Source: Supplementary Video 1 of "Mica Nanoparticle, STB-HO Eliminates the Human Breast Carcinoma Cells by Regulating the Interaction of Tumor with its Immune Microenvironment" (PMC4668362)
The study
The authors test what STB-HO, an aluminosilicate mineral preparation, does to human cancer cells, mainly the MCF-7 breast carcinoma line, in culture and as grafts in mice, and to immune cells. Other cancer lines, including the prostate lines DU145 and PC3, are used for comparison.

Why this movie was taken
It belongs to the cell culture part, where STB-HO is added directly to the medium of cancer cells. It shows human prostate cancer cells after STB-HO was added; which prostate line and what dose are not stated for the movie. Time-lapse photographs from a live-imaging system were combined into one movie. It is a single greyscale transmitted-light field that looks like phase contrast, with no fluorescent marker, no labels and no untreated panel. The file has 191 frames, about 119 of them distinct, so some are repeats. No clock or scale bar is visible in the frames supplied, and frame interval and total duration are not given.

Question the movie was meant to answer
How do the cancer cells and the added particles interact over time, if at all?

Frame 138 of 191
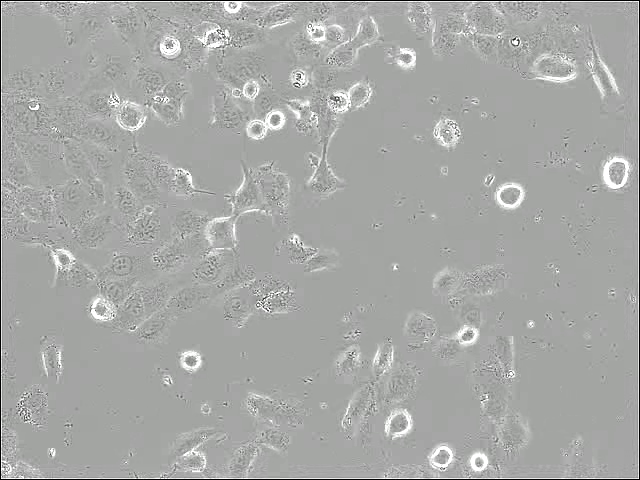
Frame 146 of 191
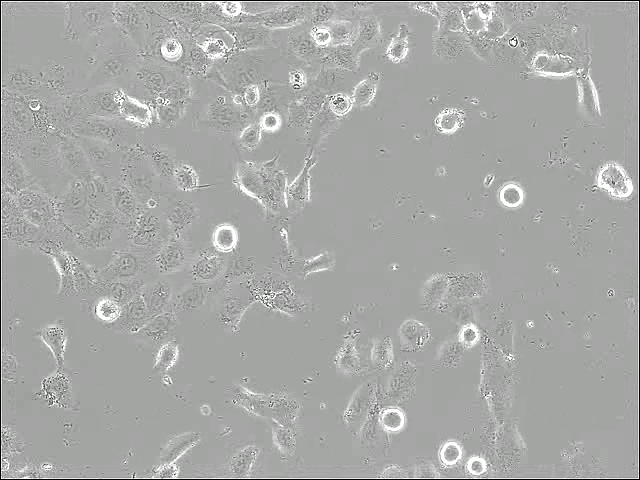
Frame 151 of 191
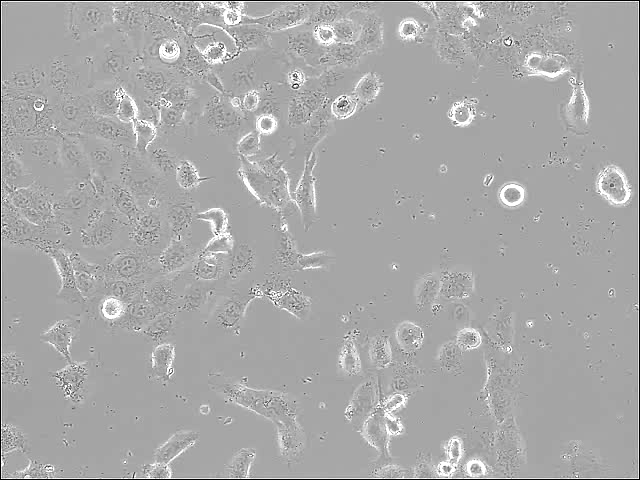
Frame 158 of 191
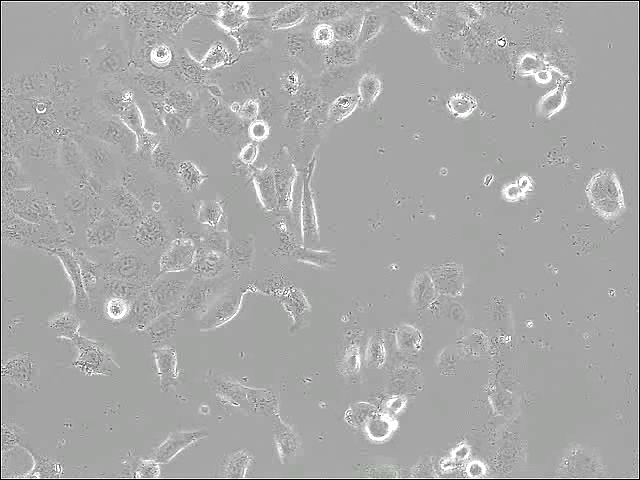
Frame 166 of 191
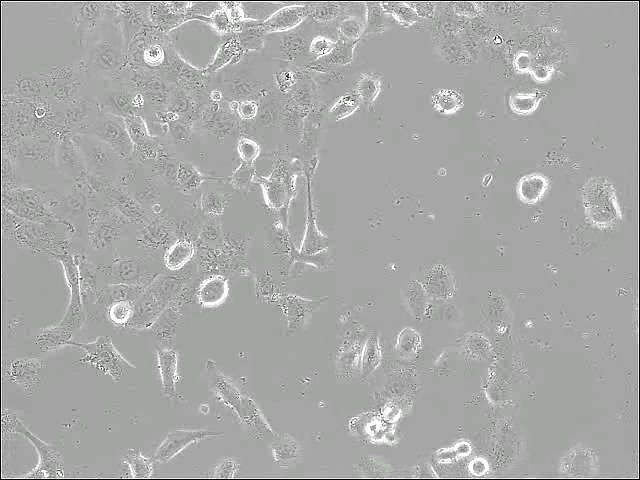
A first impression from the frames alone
A rim aggregate moves over the cell body, stays there through shape changes, and looks brighter late on. Seen: a dark aggregate sits at the rim until about 138, lies over the body by about 146, and remains central while the cell elongates, becomes lens-shaped and rounds. By 173-191 the central object is partly bright and refractile rather than only dark. Inference: engulfment into a vacuole would explain the path, the retention and the contrast change. Transport on the upper surface by actin flow plus a change of focus would also do so. This is the movie's best uptake candidate.

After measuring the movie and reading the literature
Mineral clump rides onto a cancer cell
In one prostate cancer cell a mineral clump moves from the edge to over the cell body, stays about five hours and turns brighter, but the movie cannot show whether it was swallowed, and one similar clump earlier went back to its cell's edge.

The test that would settle this, whether the aggregate lies inside or on the cell, cannot be run on a single phase-contrast plane. What follows is one carrier cell in one movie without an untreated panel.

The reported events are real. In DU145 cells given STB-HO and imaged every 15 minutes, an aggregate sits at the edge of a rounded cell, 8-12 pixels from its centre, until frame 137. It is 5.8 pixels away at 140 and 3.6 at 145, then stays over the body for about five hours, off-centre until about 172. Its core averages 156 grey levels at 140-165 and 202 at 167-191. Two cruder measures overlap between the periods because the bright cell halo leaks in.

The brightening is a step at 165-167, roughly two hours after the move. Sharpness does not step then, either across the field or around the cell, and a dark aggregate on a nearby cell does not brighten (174 versus 168). So the change is local to this aggregate. Tilting, height or the cell beneath could cause it; so could a vacuole changing after entry. I favour the former, because other aggregates show the bright, dark-edged look early in the movie and one of them lost it at the rim.

I followed four objects lying over cell bodies, not a complete census. Three of four, including this one, remained to the end, which is what engulfment predicts. One of four did not: bright over its cell at frames 40-50, it was duller at the rim by 53, between two cells at 73 and on the neighbour at 75-78. Identity across the gaps is inferred. That case shows that a bright central position need not be permanent; it does not show where the carrier's aggregate is. Inside and outside remain about equally likely.

The paper already presents this movie as phagocytosis and, in the material I opened, gives no inside/outside test for these cells. Non-phagocytic cells can ingest micrometre-sized chips, and surface-bound beads can be carried inward. The asbestos work in macrophages is the nearest methodological parallel: short internalised fibres were not clear in phase contrast alone, confocal sections separated surface from internal fibres, and expulsion was suggested. The event is thus an example of what the authors claim, and not proof of it. The remaining new element is the single reversal and apparent hand-off, worth checking only with labelled particles and z-sections.

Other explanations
1. Engulfment into a vacuole (about 50%). For: path and retention here; retention in 3 of 4 followed objects; HeLa cells take up 3-um chips. Against: no cup, closure or vacuole wall is resolvable; 1 of 4 reversed. 
2. Surface attachment with actin-driven rearward transport. For: surface-bound beads are carried toward the nucleus. Against: no flow can be seen at 15-min sampling; D's rim aggregate did not move inward over 105-157. 
3. Cell spreading under or around a stuck aggregate. For: the cell changes from tight and halo-bright to larger and flatter across the move. Not separable from 2. 
4. Field-wide focus change: unlikely (about 5%). 
5. Repeated-frame or compression artefact: unlikely; seen in 11 late distinct exposures. 
6. Cell B's reversal as expulsion rather than surface sliding: possible; not distinguishable.

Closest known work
Nearest: PMC4668362 (opened), the same movie and the general claim of phagocytosis. Left over: the timing of this one event, the delayed brightness step, and one reversal with apparent hand-off (cell B). 
PMC6549298 (opened): live imaging of asbestos in RAW 264.7 macrophages; short internalised fibres are not clear in phase contrast alone, surface and internal fibres were separated by confocal, and exocytosis is proposed. Same limitation as here; differs in cell, mineral and having the test. 
PMC7279308 (opened): HeLa cells internalise 3-um silicon chips, in vesicles; lipofected. 
PMC5299216 (opened): rearward transport of surface beads on fibroblasts. 
PMC4323240 (opened): mica raises phagosome and lysosome genes in macrophages. 
PMC3765551, PMC4823064 (keyword reads): STB-HO in other cells; no uptake passage found.

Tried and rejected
Field-wide refocus and shared brightening of a nearby aggregate: not found. 5-px disc and automatic maximum: contaminated by halo and overlapping between periods; reported. Debris as focus reference: overrun by cells and compressed. Tracing the carrier's aggregate back through 90-113: identity lost. Full census of aggregates: whole-field frames are too cluttered, so the 4 followed objects are not a random sample.

